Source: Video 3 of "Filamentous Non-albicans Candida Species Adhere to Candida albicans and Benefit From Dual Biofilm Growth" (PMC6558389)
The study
The authors grow Candida species alone or together in a flow chamber that models saliva flow in the mouth, and image biofilm development in real time.

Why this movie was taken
It is one of three single-species time-lapses (C. albicans, C. dubliniensis, C. tropicalis). By file number this is C. tropicalis alone; no species label is visible in the frames supplied. Darkfield imaging, no fluorescent marker: cells and biofilm scatter light and appear bright on a dark background. Single panel. Cells are in Spider medium at 37°C, flowing at 3.3 ml/min (0.8 dynes/cm²). The chamber is seeded with cells for 1 h (attachment phase), then cell-free medium is circulated (growth phase). The methods give an image every 2 min in the first phase and every 15 min in the second, so playback speed is not uniform. The printed clock runs from 0.27 h to 20.50 h. The red scale bar has no printed value (50 µm in the related figure; not confirmed for the movie).

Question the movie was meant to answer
How do cells of this species behave on the surface under flow, what forms do they take, and how does surface cover change with time?

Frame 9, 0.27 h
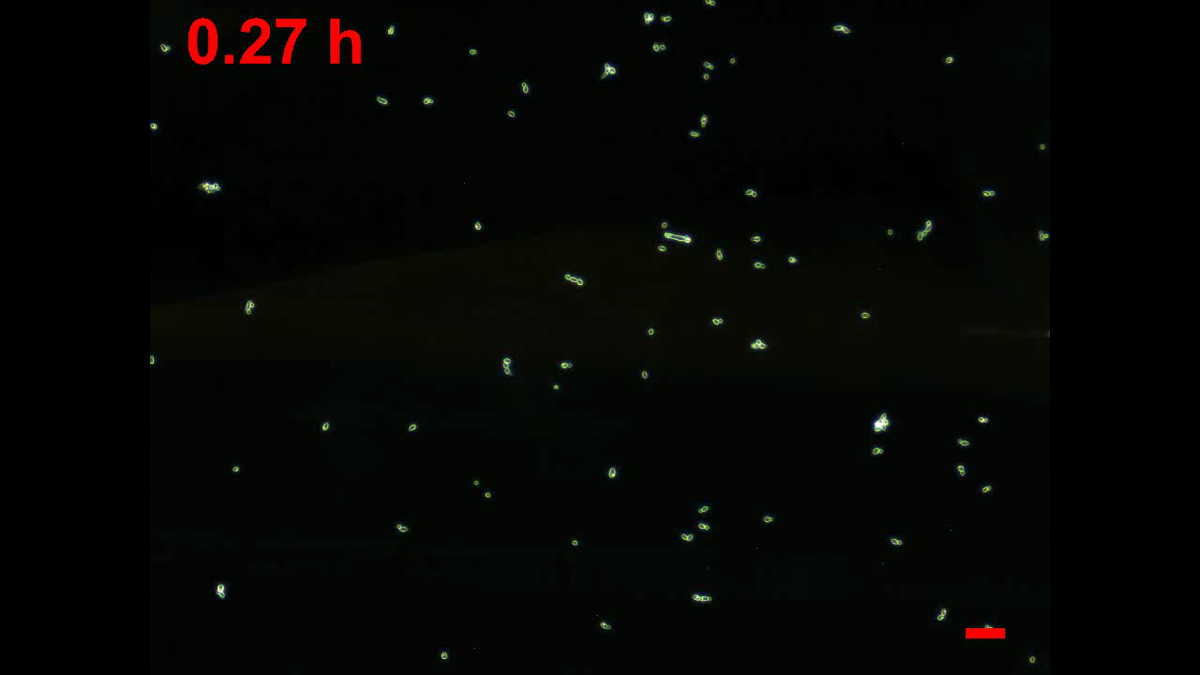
Candida tropicalis, an opportunistic yeast, is at the start of colonising a surface, with cells settling from the flowing medium and held against shear by their walls. In Candida species generally, mannoprotein adhesins in the outer wall, together with nonspecific forces, make the first contact. Attached cells then bud, and may elongate into pseudohyphae or hyphae whose daughters stay joined, building a biofilm bound by cell-cell adhesion and secreted matrix. Spider medium at 37°C strongly favours filamentation in C. albicans; how far C. tropicalis responds is what the movie tests. Surface cover will depend on the balance between arrival, growth and detachment under saliva-like shear.

At 0.27 h the system is in the attachment phase, while cells are still being supplied. Several dozen cells lie scattered over mostly bare surface, their walls scattering light as bright rims around oval bodies. Most are single yeasts or pairs that look like mother and bud, so the inoculum was probably dividing. A few short chains and compact clumps may have arrived already joined. One clearly elongated cell stands out, but no branching filaments are visible. The sharp outlines suggest the cells are held at the surface, though one frame cannot show how firmly.

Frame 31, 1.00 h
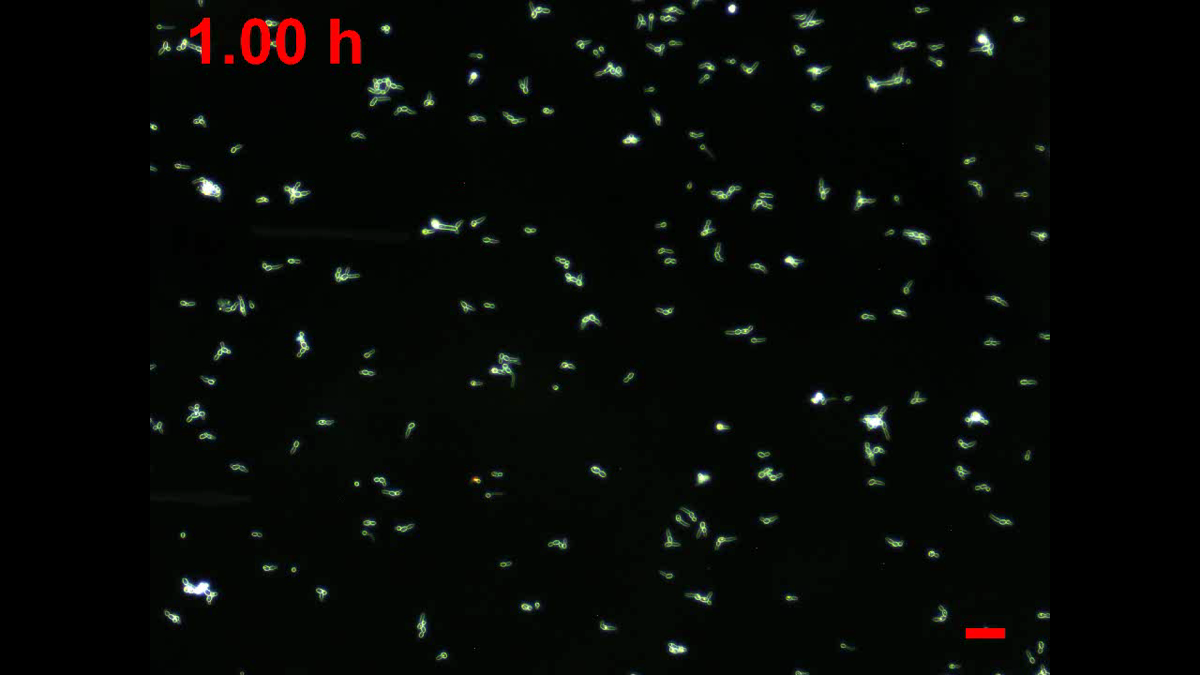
The population is still building mainly by recruitment from the flow: new yeasts and small groups keep settling on bare surface and mostly stay put, and cell-bearing sites rise about 2.5-fold by 1.00 h. Arrival is slowing, however, from about seven new sites per 2 min at first to about four after 0.5 h. Most of the surface is still bare, so crowding is unlikely; the circulating inoculum is probably being used up.

Attached cells are also growing. Singles and pairs near the left side lengthen in place, one early chain pushes out a curved projection, and a small round cell sprouts a thin one after about 0.6 h. This polarised growth probably reflects actin-guided wall synthesis at the tip. The projections could be germ tubes or elongated pseudohyphal buds, since septa and constrictions are not resolved.

Attachment is not firm for every cell. What appears to be the same elongated cell slides in steps before stopping by 0.50 h. A bright clump present at 0.87 h is gone by 1.00 h, when a similar one sits on a resident trio farther along the same direction; it may have rolled downstream and been caught by cell-cell adhesion. C. albicans also rolls under flow before attaching firmly (PMC6707306).

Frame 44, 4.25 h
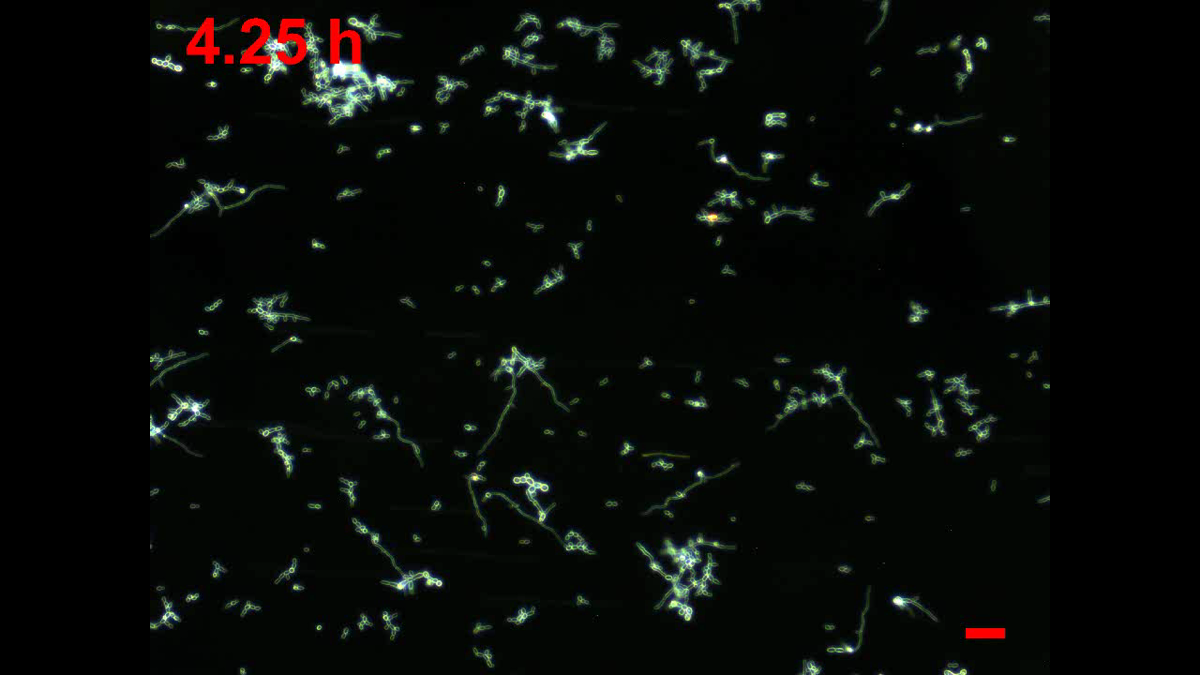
Attached cells grow in place between abrupt, field-wide exchanges that sweep away most yeast-form colonies and lay down others. In most 15 min intervals only about 4-12% of the cell-covered area is vacated; at 2.00, 2.50, 3.25, 3.50 and 4.25 h, 42-64% is vacated and cells appear in new places, although persisting filaments keep their positions. Such synchrony suggests a flow disturbance, perhaps a pulse or bubble, acting on weakly held cells, but flow is not recorded. The paper's C. albicans recording loses at most 3% per interval over this period. Large dense aggregates also lodge for one or two views, then disappear.

At least three founders persist: the chain with the curved projection, the small round cell with a thin one, and a tiny neighbour. Their narrow filaments keep lengthening, the chain's to about 2.5 scale bars, and the chain gains a second arm. Sustained, nearly uniform tip growth favours hyphae over elongated buds, though septa remain unresolved. In the 4.25 h exchange, about 93% of thin filament length stays against 38% of small yeast groups, so filaments are retained preferentially; C. albicans germ tubes grip catheter surfaces far more strongly than yeasts (PMC7595616).

Most colonies still bud as short, rounded cells. Many small yeasts appear at 4.25 h, after seeding ended, so they are probably shed daughters resettling locally or from recirculated medium.

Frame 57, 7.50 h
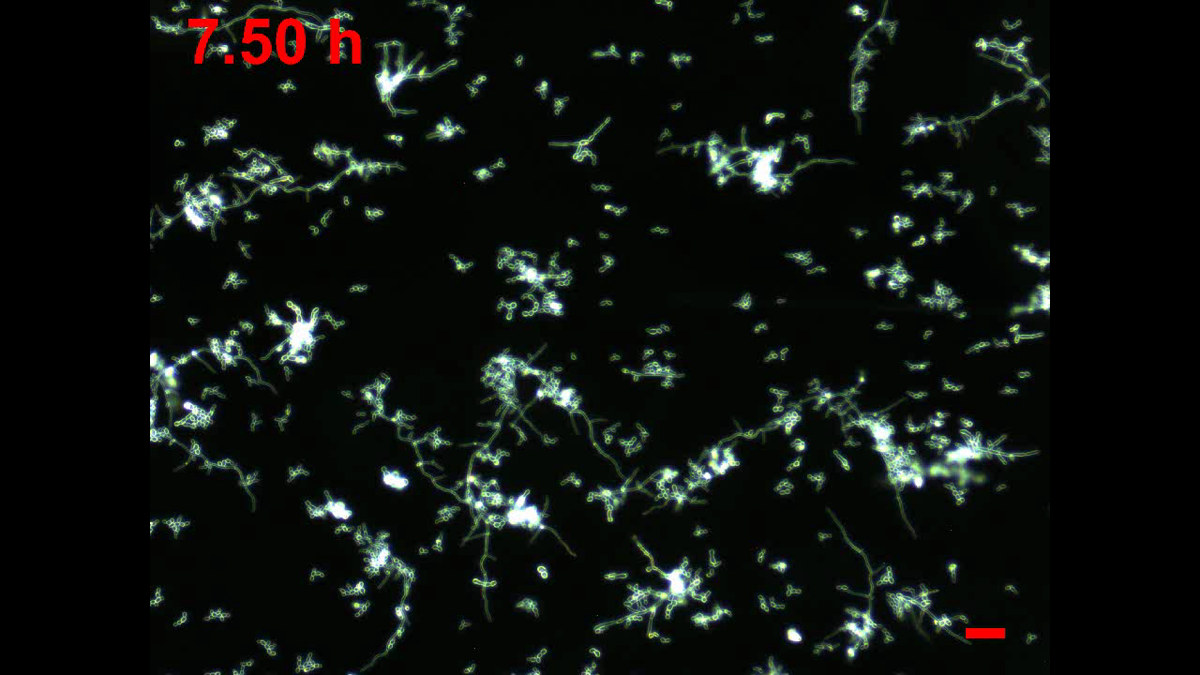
Filaments are becoming the biofilm's lasting framework, while yeast-form colonies turn over in sudden steps around them. Exchanges at 4.75, 5.75, 6.00, 6.50 and 7.25 h each vacate 24-47% of the cell-covered area, against 3-12% in the intervals between. Across them, 81-96% of thin filament length stays in place but only 33-62% of small yeast groups do, partly because new cells land on old sites. Form and retention are therefore strongly linked, though age or initial attachment could contribute.

Several filamentous founders persist to 7.50 h, including two large forked ones whose arms have lengthened markedly. Neighbouring filaments now meet or overlap, linking once separate colonies into an open network. Short chains and rounded cells increasingly line the older stretches, while the tips remain comparatively bare. This suggests that apical growth continues as subapical compartments bud; some clusters could instead be captured cells. Dense clumps scatter strongly along the network, consistent with growth in depth.

Thickening does not guarantee retention: a large upper-left aggregate expands until 7.00 h, then loses most of its mass by 7.25 h, leaving a filament-bearing remnant. A compact yeast colony disappears in the same step. Cover rises overall, but much surface remains open and dotted with small yeast groups.

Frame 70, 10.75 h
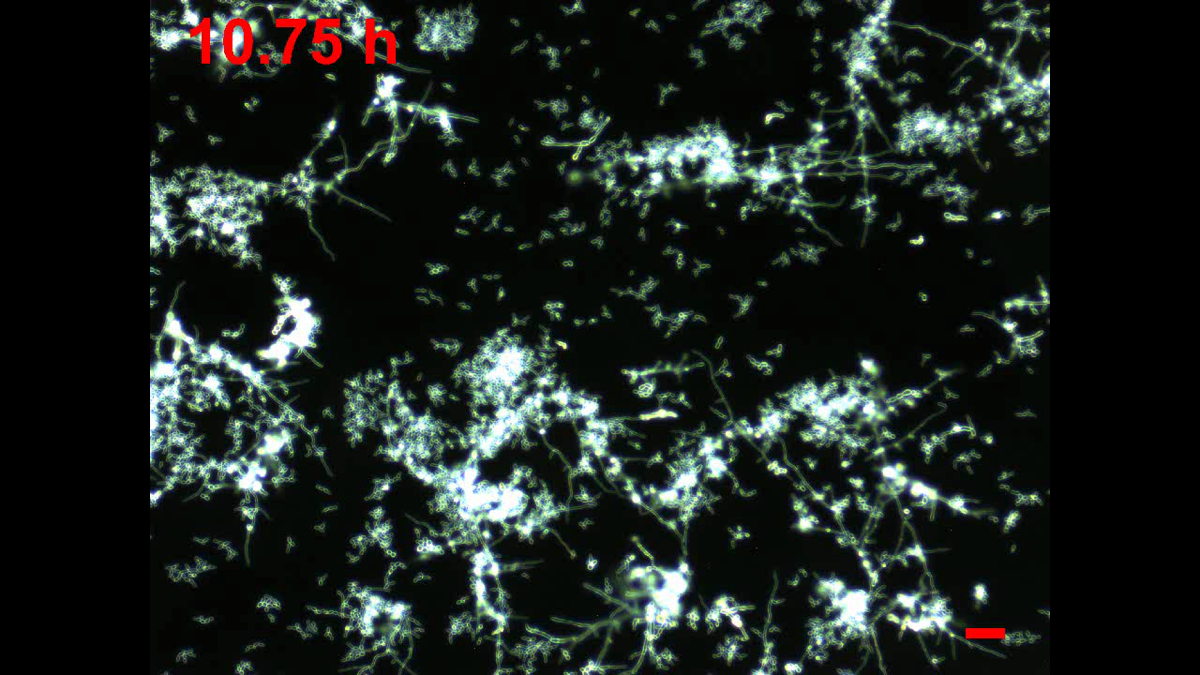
The retained filaments now act as a scaffold on which yeast-form cells build the biofilm, turning the open network into thick, cell-packed bands. From about 9.00 h, collars along the central forked filaments widen, fuse, and bury much of the older hyphae by 10.75 h. Between 9.25 and 10.25 h cell cover rises by about two thirds while at most 3% is vacated per 15 min. This quiet, in-place spread supports subapical budding as the main source, with captured cells probably adding to it. Bare tips and new side branches still extend beyond the collars, and the upper-left filament links to a neighbouring colony by 9.00 h.

Exchange steps frame this growth, at 7.75, 8.00, 8.75, 9.25 and, more weakly, 10.50 h. By 8.00 h a central yeast colony and several dense clumps lose most of their cells. At the upper-centre colony, the surviving filaments are densely repopulated by 10.75 h, so a remnant can seed recovery. A lower-left founder shows how filaments yield without letting go: its cell-laden upper part folds over from 7.75 h and curls into a loop by 8.75 h, while the lower arm stays anchored.

Between the bands, yeast groups stay small because each step removes or moves about half of them. Cover therefore rises mainly around the network.

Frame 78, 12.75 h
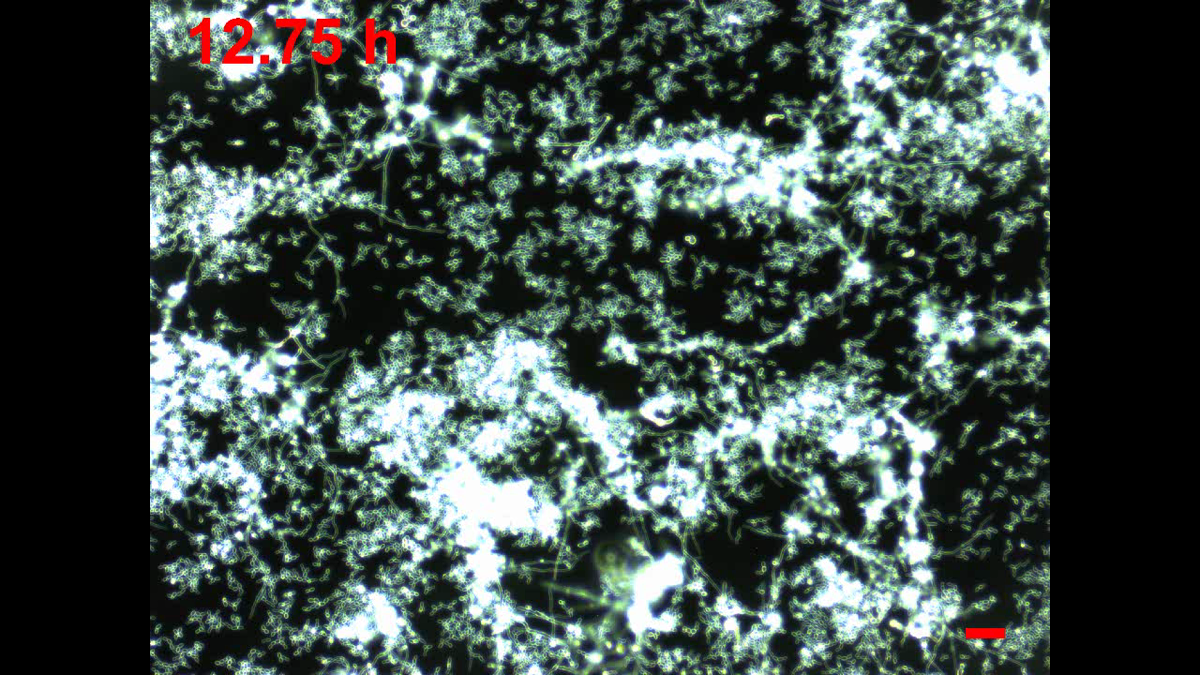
Surface cover is now rising almost everywhere, from roughly a quarter to over half of the field, because yeast-form growth and resettling outpace loss even between the bands. The small groups that stayed limited until 10.75 h become many-celled patches, beginning to merge by 12.75 h, so my earlier reading that cover rises mainly around the network no longer holds. One compact group just above the lower-right band enlarges in place from 11.50 h, which supports local budding.

Yeasts are still rearranged in abrupt steps, at 11.00, 11.50, 12.00 and 12.50 h, but these no longer cut total cover: new cells now appear in at least as much space as old ones leave. They probably come from the growing biofilm, directly or through recirculated medium.

The filament network also rearranges. Between 11.75 and 12.00 h, in one of these steps, a cell-laden strand spanning about six scale bars appears right of centre, far too fast for tip growth. Flow probably swung a loosely tethered filament or delivered a detached one; it then stays and gathers cells. Lower-right arms similarly shift by 11.50 h and become thick cords. The dense left-hand crescent is lost between 11.25 and 11.50 h. The bands thicken, although saturated scattering hides their depth.

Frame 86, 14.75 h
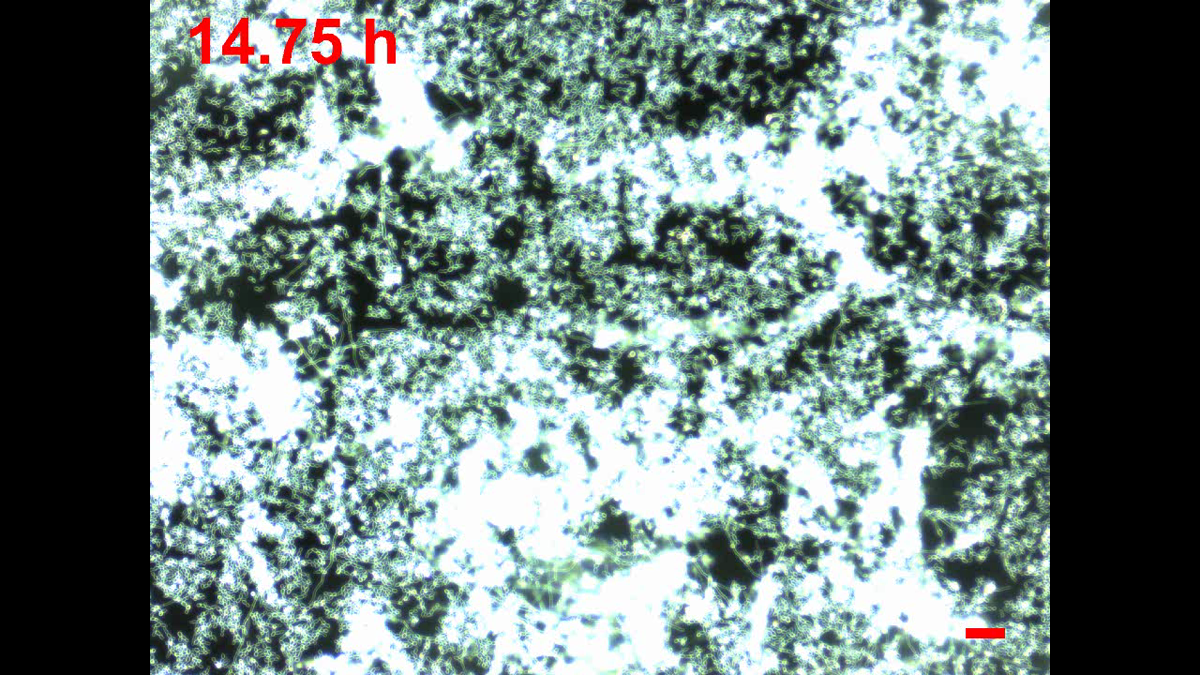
The biofilm is closing over the surface as yeast-form cells fill the spaces between filament-supported bands, with growth and resettling together outpacing loss. Patches enlarge and merge from 12.75 to 14.00 h, consistent with continued budding, with one further exchange of cells at 13.25 h. The sharp infilling between 14.00 and 14.25 h, clearest along the upper centre, is another such step: open spaces gain a sheet of single yeasts and short chains within one interval, too fast for division alone. The cells were probably shed nearby, upstream or from recirculated medium.

In the same step, much of the upper central mass and many dense patches change from saturated scatter to resolvable cells, so thick regions shed upper layers and may have supplied some of the arrivals. The gaps between cells do not darken at the same time, so a dimmer exposure is an unlikely explanation. Over the next half hour the new layer stays in place and thickens, as expected from budding.

The upper-right filament junction becomes a broad, cell-packed ridge, while hazy filaments and clumps at lower centre lie outside the focal plane, supporting growth in depth. By 14.75 h the cover is a nearly continuous but gap-ridden, mostly yeast-form layer, and a few filaments still cross the gaps.

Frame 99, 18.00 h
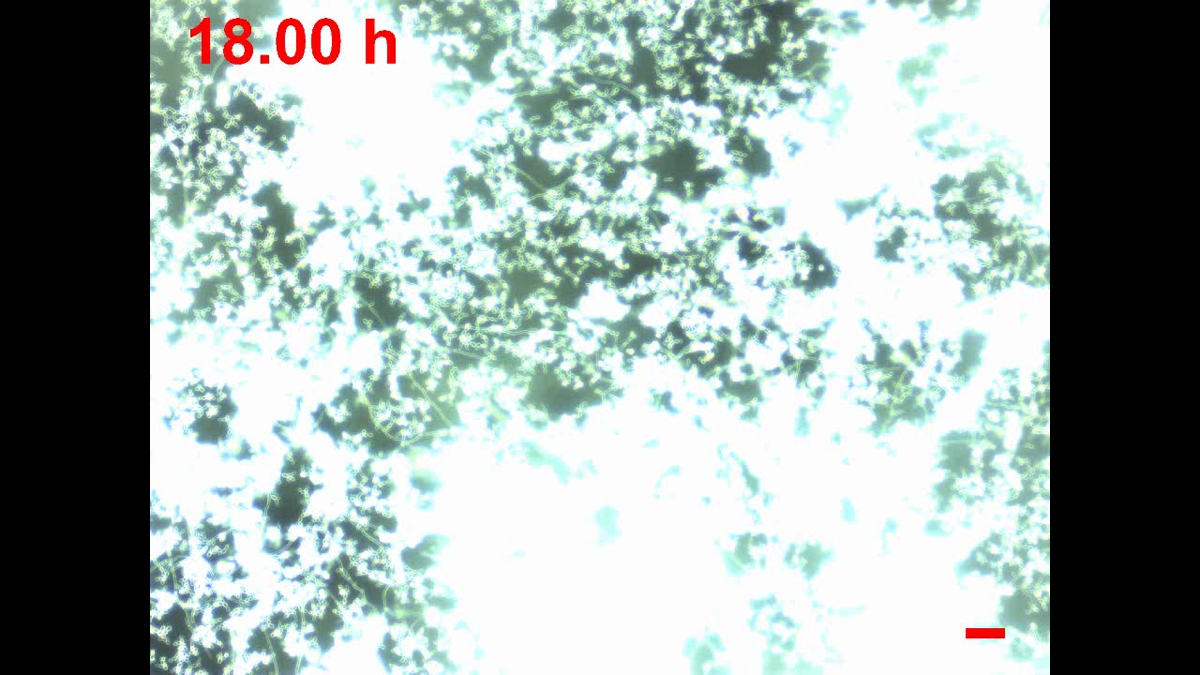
The biofilm keeps building but sheds a large part of its cell layer in one step, so dense cover is not the same as stable cover. Cells are partly rearranged at 15.00 and 15.25 h without net loss, and yeast-form cells then keep filling gaps until 16.75 h. By 17.00 h the centre has lost many of them: new gaps open, the upper-centre band breaks up, and short chains and filaments lie exposed. The haze between cells also halves, as expected if out-of-focus biofilm has gone, though a brightness change could add to this; it cannot create the rearranged gaps. The closing layer I described at 14.75 h was therefore only temporary.

Such abrupt loss suggests sloughing of a thicker layer. Because it is as sudden and widespread as the earlier exchanges, the same kind of flow disturbance may have triggered it, but now far more leaves than lands. The band's loss again shows that filament-supported growth can fail.

Elsewhere, the upper-left, upper-right and lower-central masses survive and expand, the last becoming almost continuous by 18.00 h. Remaining central clusters also enlarge in place from 17.00 h, probably mainly by budding. Blurred gap edges suggest thick biofilm outside the focal plane, although haze and saturation partly inflate the apparent recovery.

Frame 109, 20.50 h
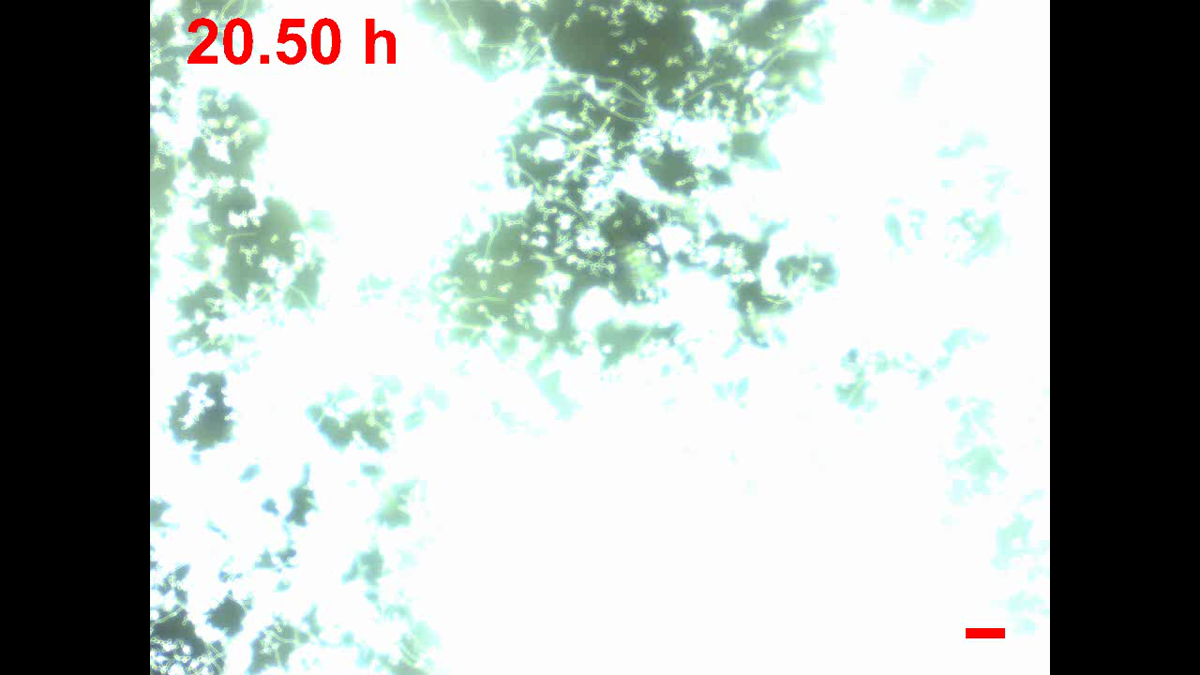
The biofilm is separating into thick, persistent masses and thinly populated patches, as yeast-form cells shed twice more from the centre. A first step by 18.25 h opens the upper-centre gap. A larger one, between 19.00 and 19.25 h, strips cells across the central and left patches, so the central recovery I described at 18.00 h was short-lived. Between steps the remaining cells hold their places and clusters thicken. Dimmer scatter at 19.25 h exaggerates the thinning, but the gaps persist after brightness returns.

Long filaments stay in place across the depleted centre while many surrounding yeasts disappear, which suggests that hyphae are held more firmly than the cells packed around them, as in the earlier exchanges. Some single yeasts and small groups also remain and could reseed the surface.

From 19.25 to 20.50 h, surviving clumps and the edges of the large masses expand, probably by budding and recapture, yet the most depleted patches stay sparse. The right and lower-central masses close most of their gaps, although haze and saturation inflate this. Final cover is therefore extensive but uneven, and still subject to sloughing.

